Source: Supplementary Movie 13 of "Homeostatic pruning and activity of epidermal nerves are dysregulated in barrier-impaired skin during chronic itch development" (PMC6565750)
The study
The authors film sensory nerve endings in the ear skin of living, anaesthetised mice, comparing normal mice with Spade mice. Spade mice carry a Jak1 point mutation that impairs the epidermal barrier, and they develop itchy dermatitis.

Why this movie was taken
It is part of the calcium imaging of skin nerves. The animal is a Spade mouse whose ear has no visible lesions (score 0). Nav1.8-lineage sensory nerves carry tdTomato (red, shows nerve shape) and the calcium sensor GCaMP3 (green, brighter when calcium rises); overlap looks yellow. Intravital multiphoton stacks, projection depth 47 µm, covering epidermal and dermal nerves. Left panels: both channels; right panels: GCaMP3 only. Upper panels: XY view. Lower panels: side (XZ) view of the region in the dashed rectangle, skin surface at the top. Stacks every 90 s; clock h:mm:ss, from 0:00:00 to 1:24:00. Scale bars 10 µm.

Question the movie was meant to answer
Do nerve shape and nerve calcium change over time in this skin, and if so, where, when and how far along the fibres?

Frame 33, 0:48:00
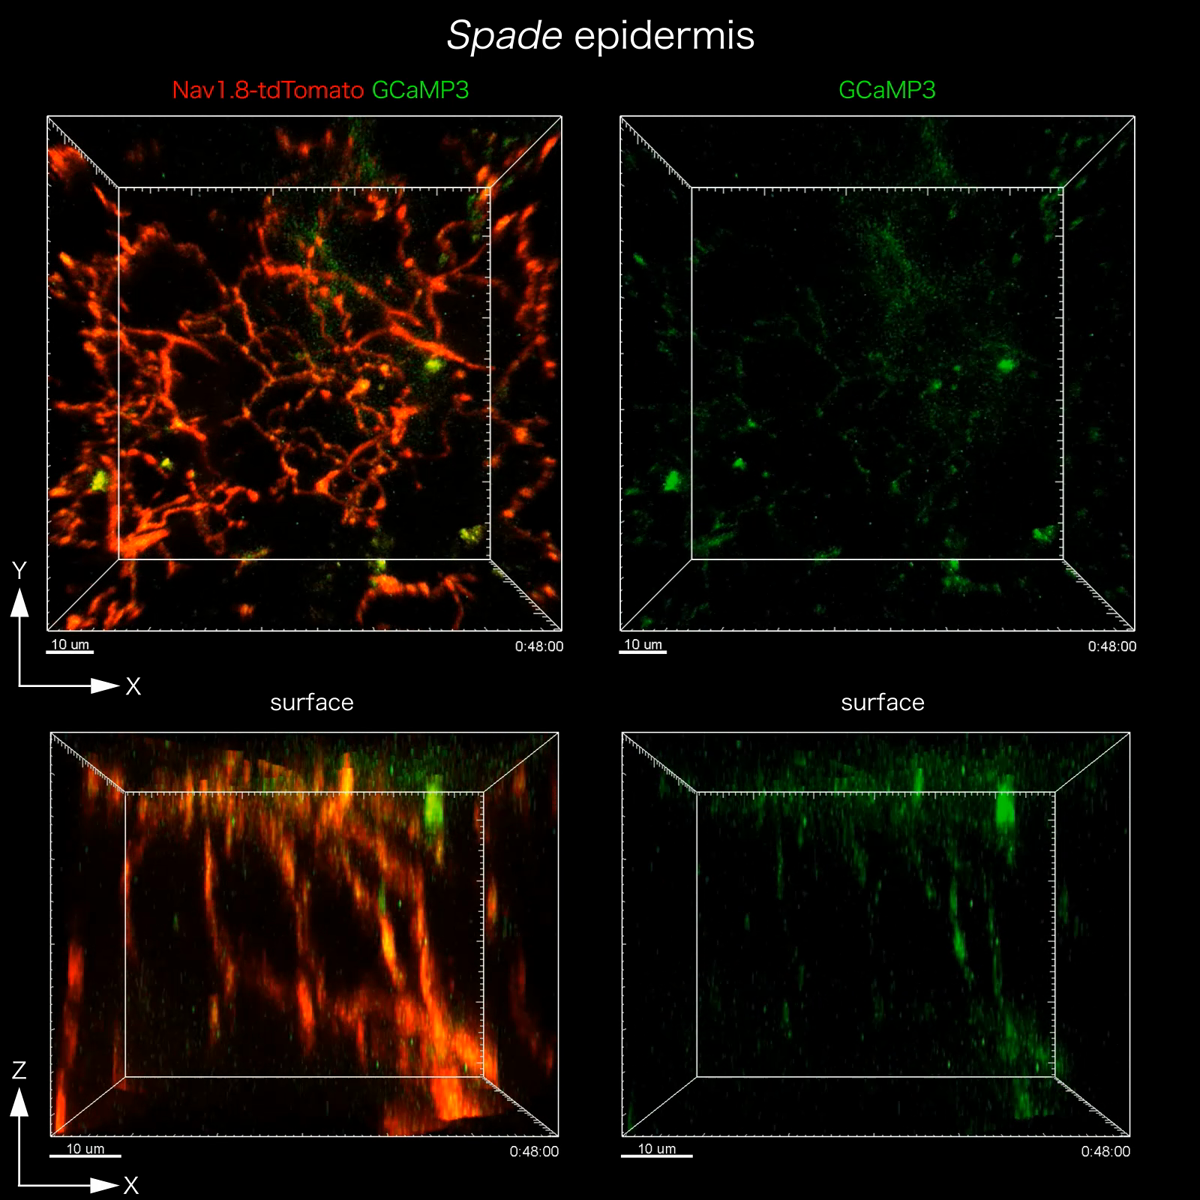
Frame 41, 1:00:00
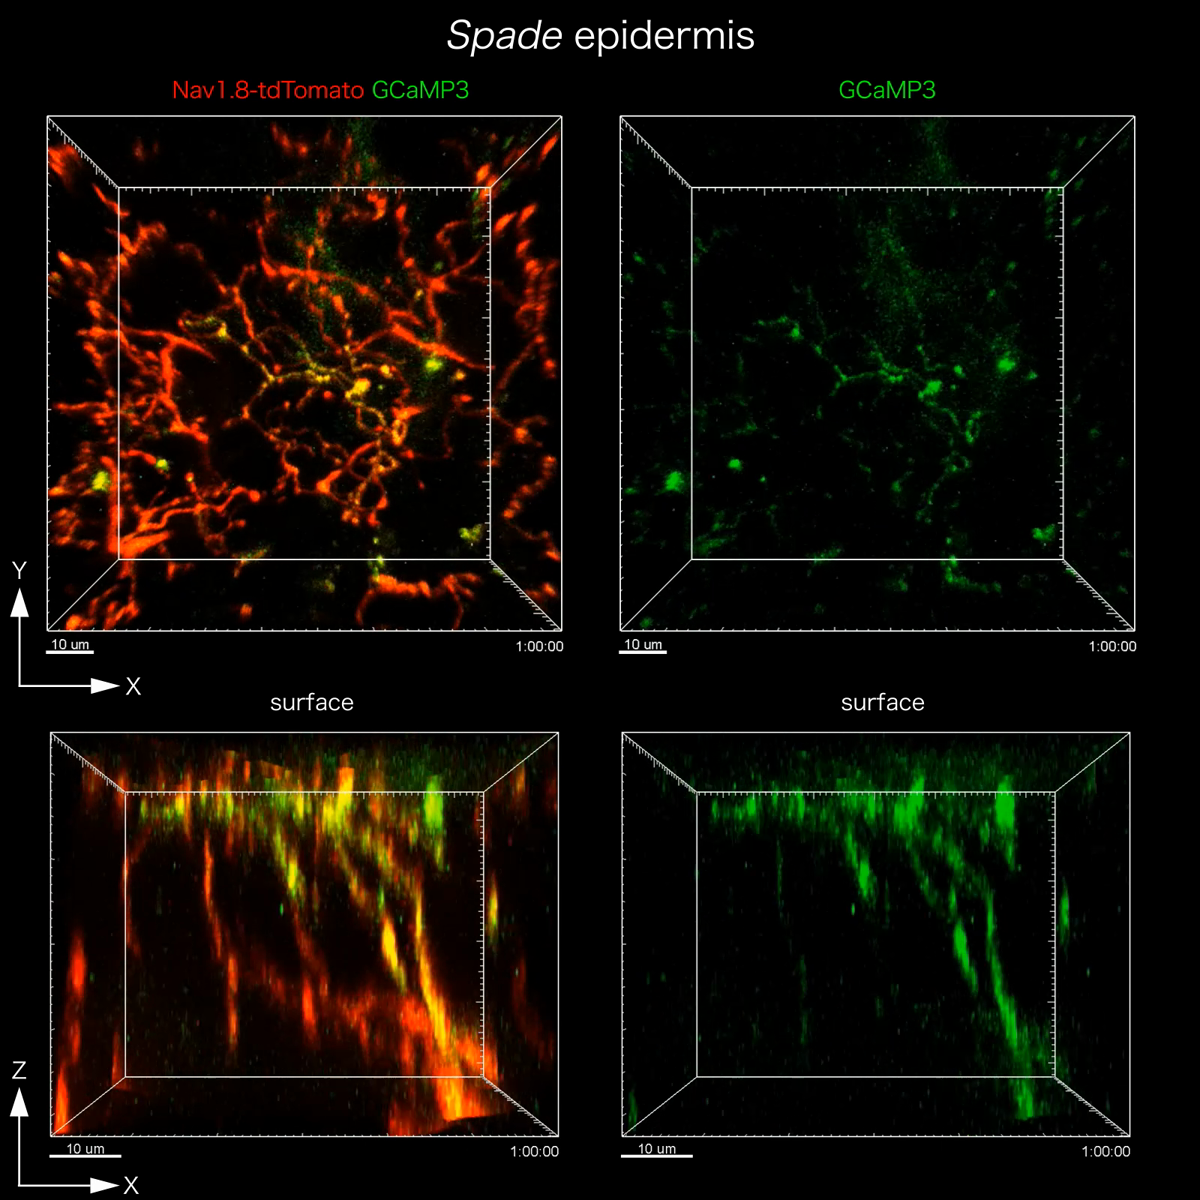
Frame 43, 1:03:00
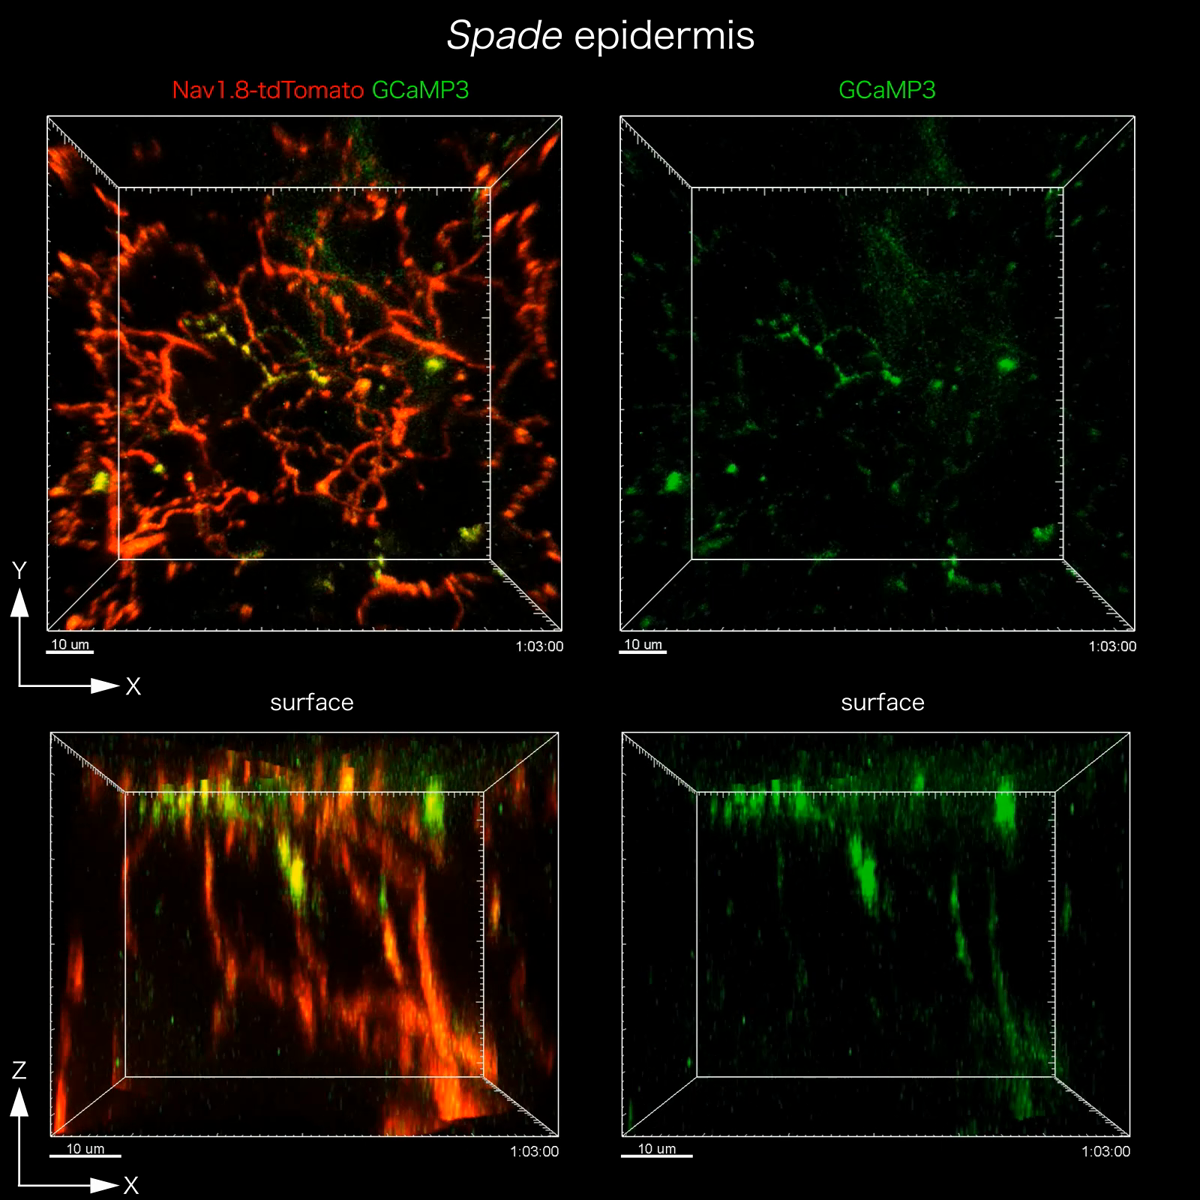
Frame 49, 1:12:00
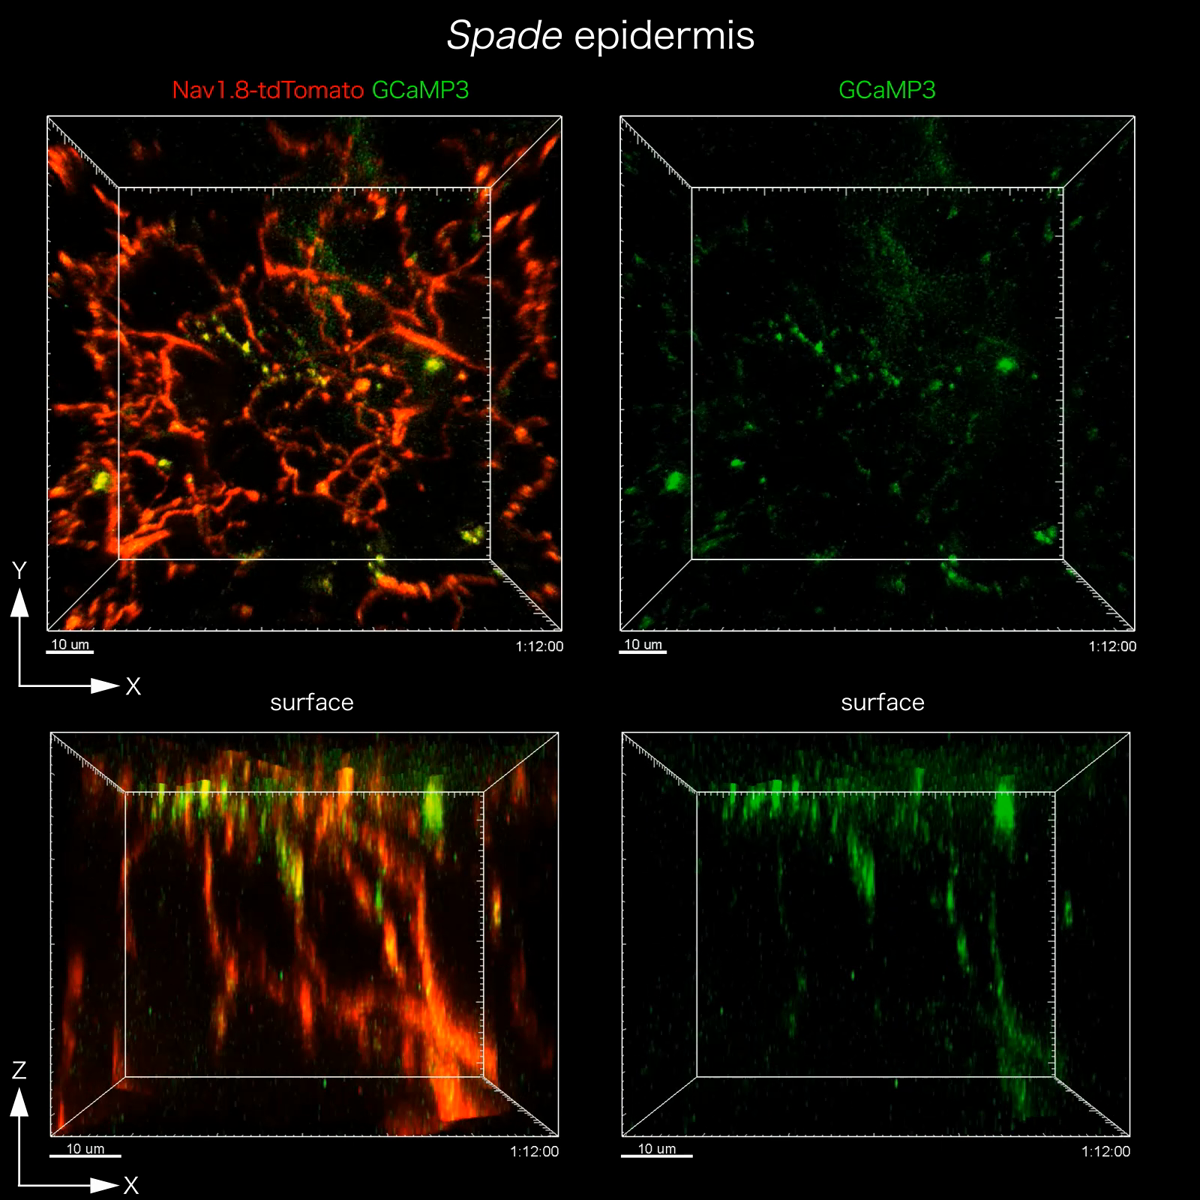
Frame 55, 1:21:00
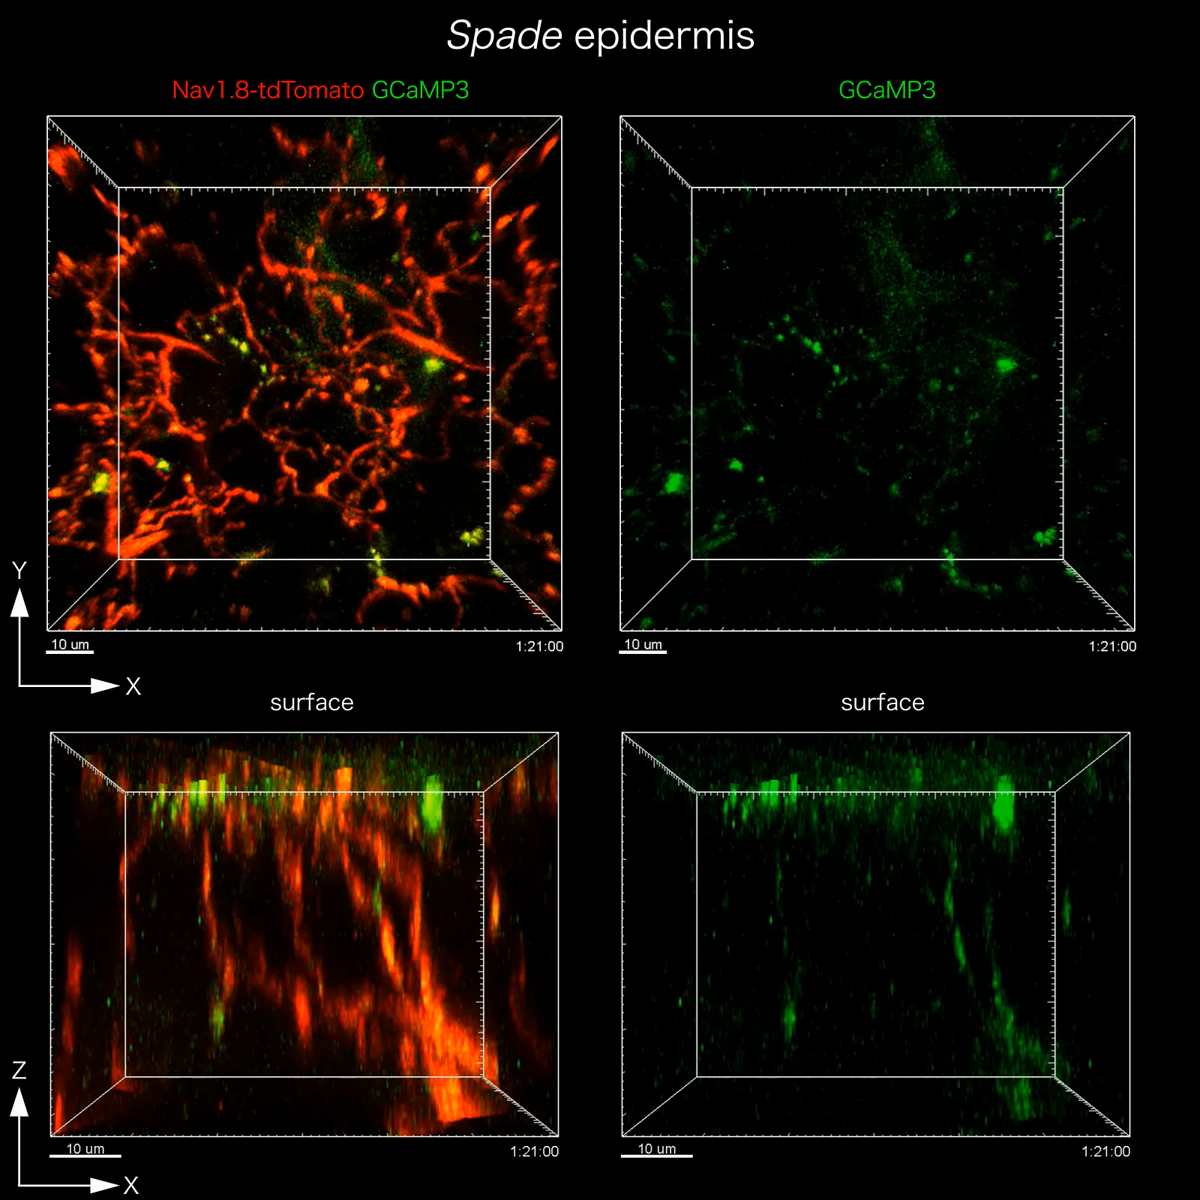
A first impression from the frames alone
One long-range calcium rise has two outcomes: most branches recover, while one stays loaded and fragments. Seen: at 0:57:00 these fibres are near baseline. At 1:00:00 GCaMP3 lights a connected set of terminals, ascending fibres and a strand into the trunk. By 1:03:00 most of it is dark again with intact tdTomato, but one branch and the fibre stretch beneath it stay bright, and the branch now has gaps. The tdTomato-poor spot stays bright throughout, which argues against a focus change. Known: spikes can carry calcium entry along an axon, and high sustained calcium can activate proteases that cut the cytoskeleton. Inference: a shared electrical event may have been harmless where calcium was cleared and damaging where clearance failed. Alternatively, injury of the one branch may have caused an injury discharge through the rest of the axon. The second reading makes pruning a possible source of nerve signalling, and possibly of itch, before any lesion.

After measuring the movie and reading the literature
One calcium flash, one nerve branch breaks up
In one recording of pre-lesion skin from an itchy mouse, nerve endings and a deep nerve strand flashed with calcium; about half of the lit fibre pieces near the surface cleared within three minutes and mostly stayed whole, while one branch stayed loaded and broke up, as the source paper already shows.

The causal part cannot be tested here: stacks are three minutes apart, nerve connections are seen only in projection, and no spike was blocked and no branch cut. What can be checked is the event, and it is real, once.

At 60 min a patch of terminals, descending strands and the deep trunk brighten together. To avoid choosing fibres by their outcome, I cut the red network into 142 pieces before the flash. None was above threshold at 57 min; 26 were at 60. By 63 min, 13 had cleared and 13 had not, and 5 more had joined. Three of three deep regions also cleared. A steady spot and a neighbouring fibre did not change, so this is not gain or focus.

Fibre that stayed loaded tended to break. Red fell by more than a fifth in 6 of 13 sustained pieces, 1 of 13 cleared pieces and 10 of 111 that never lit. The size of the first rise did not predict loss; the level three minutes later did. Texture of the branch becomes fragmented from 63 min, not at 60. The pieces belong to one network, so the p-value is only a guide, and persistence could be cause or result of damage.

The rule is not strict. Seven of 13 sustained pieces kept most of their red, and a stretch beneath the branch stayed loaded about 12-15 minutes, then went dark with its middle intact, although its top lost some red. Calcium just below it rose weakly and further down not at all, while the spike used other strands. That raises the chance of two axons. My attempt to tie this stretch to the branch by its decay was not specific, so connection stays open.

Small rises in the branch came at 15, 24 and 36-39 min. Nothing above about 0.4 dF/F appeared in the deep strands, though the noise there is nearly that large. This fits an injury discharge from the branch but does not show it, since injury is not seen before the flash. The control movie has pruning with local calcium and no detected deep spike, in a shallower stack.

The source paper already contains the finding. Fig 5d separates the fragmenting branch from the spiking, intact part, and Fig 5f puts the dermal spike where pruning starts. Supplementary Fig 5 adds only counts in young mice. Brief, clearing calcium against persistent, destructive calcium is known in cut cultured axons. Left over is a hypothesis from one event, that pruning may discharge the nerve, at 15%.

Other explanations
(1) Shared event, damage where clearance failed, 15%. For: the initial rise does not predict loss, the 63-min level does. Against: the arch rose mainly at 63 (dF/F 1.5 then 5.5), and 7 of 13 sustained segments plus the middle of the stretch beneath kept their red. Persistence may also be a result of damage.
(2) Injury discharge, 20%. For: precursors above 0.4 only in the branch; one spike, at load onset. Against: fragmentation metric is not raised at 60 min (loop z -1.1), so injury is not seen before the spike; normal skin prunes with local calcium and no long spike; n = 1.
(3) Common outside stimulus, 20%. For: clustered in space, possibly separate roots. Against: the deep strand then needs a propagated spike.
(4) Gain, depth or focus artefact, 2%. Against: steady spot, unlit neighbour, 0 of 142 at 57 min.

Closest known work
Nearest: PMC6565750 (opened; source): same event and same split of fates. Left as new: only segment counts and the time course of the stretch beneath.
PMC8612704 (opened, passages): single DRG axons with GCaMP6/mRuby3 after laser cut: an early peak at the injury site that clears, a late one that persists to fragmentation. Same: brief against persistent calcium. Differs: culture, hours, deliberate cut, no discharge.
PMC8973397 (opened, passages): cut mouse DRG axons, early rise returns to baseline, later TRPV1-dependent rise before fragmentation. Same differences.
PMC6399429 (abstract only): TRPV1-dependent calcium in developmental DRG degeneration.
PMC4642236 (Vargas 2015): not in the open collection.
Ten searches found no paper on pruning-triggered discharge in epidermal nerve; a limited search.

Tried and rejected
Gain, depth or focus artefact: rejected. Injury visible before the flash: not found by metric; a slightly granular loop at 60 min by eye only. Outcome-selected masks: replaced by red-defined segments, which made the split less clean. Two control-fibre masks drifted and were dropped. Deep spike in Movie 12: none by a count that detects the main one (680 deep pixels against a maximum of 60), but the stack is shallower. Proximal node matched to the stretch beneath by decay: not specific. 'All of one branch stays loaded': the proximal node loses calcium by 78 min (0.12) with red kept, apart from a brief texture rise (0.34 to 0.44 at 63-66).

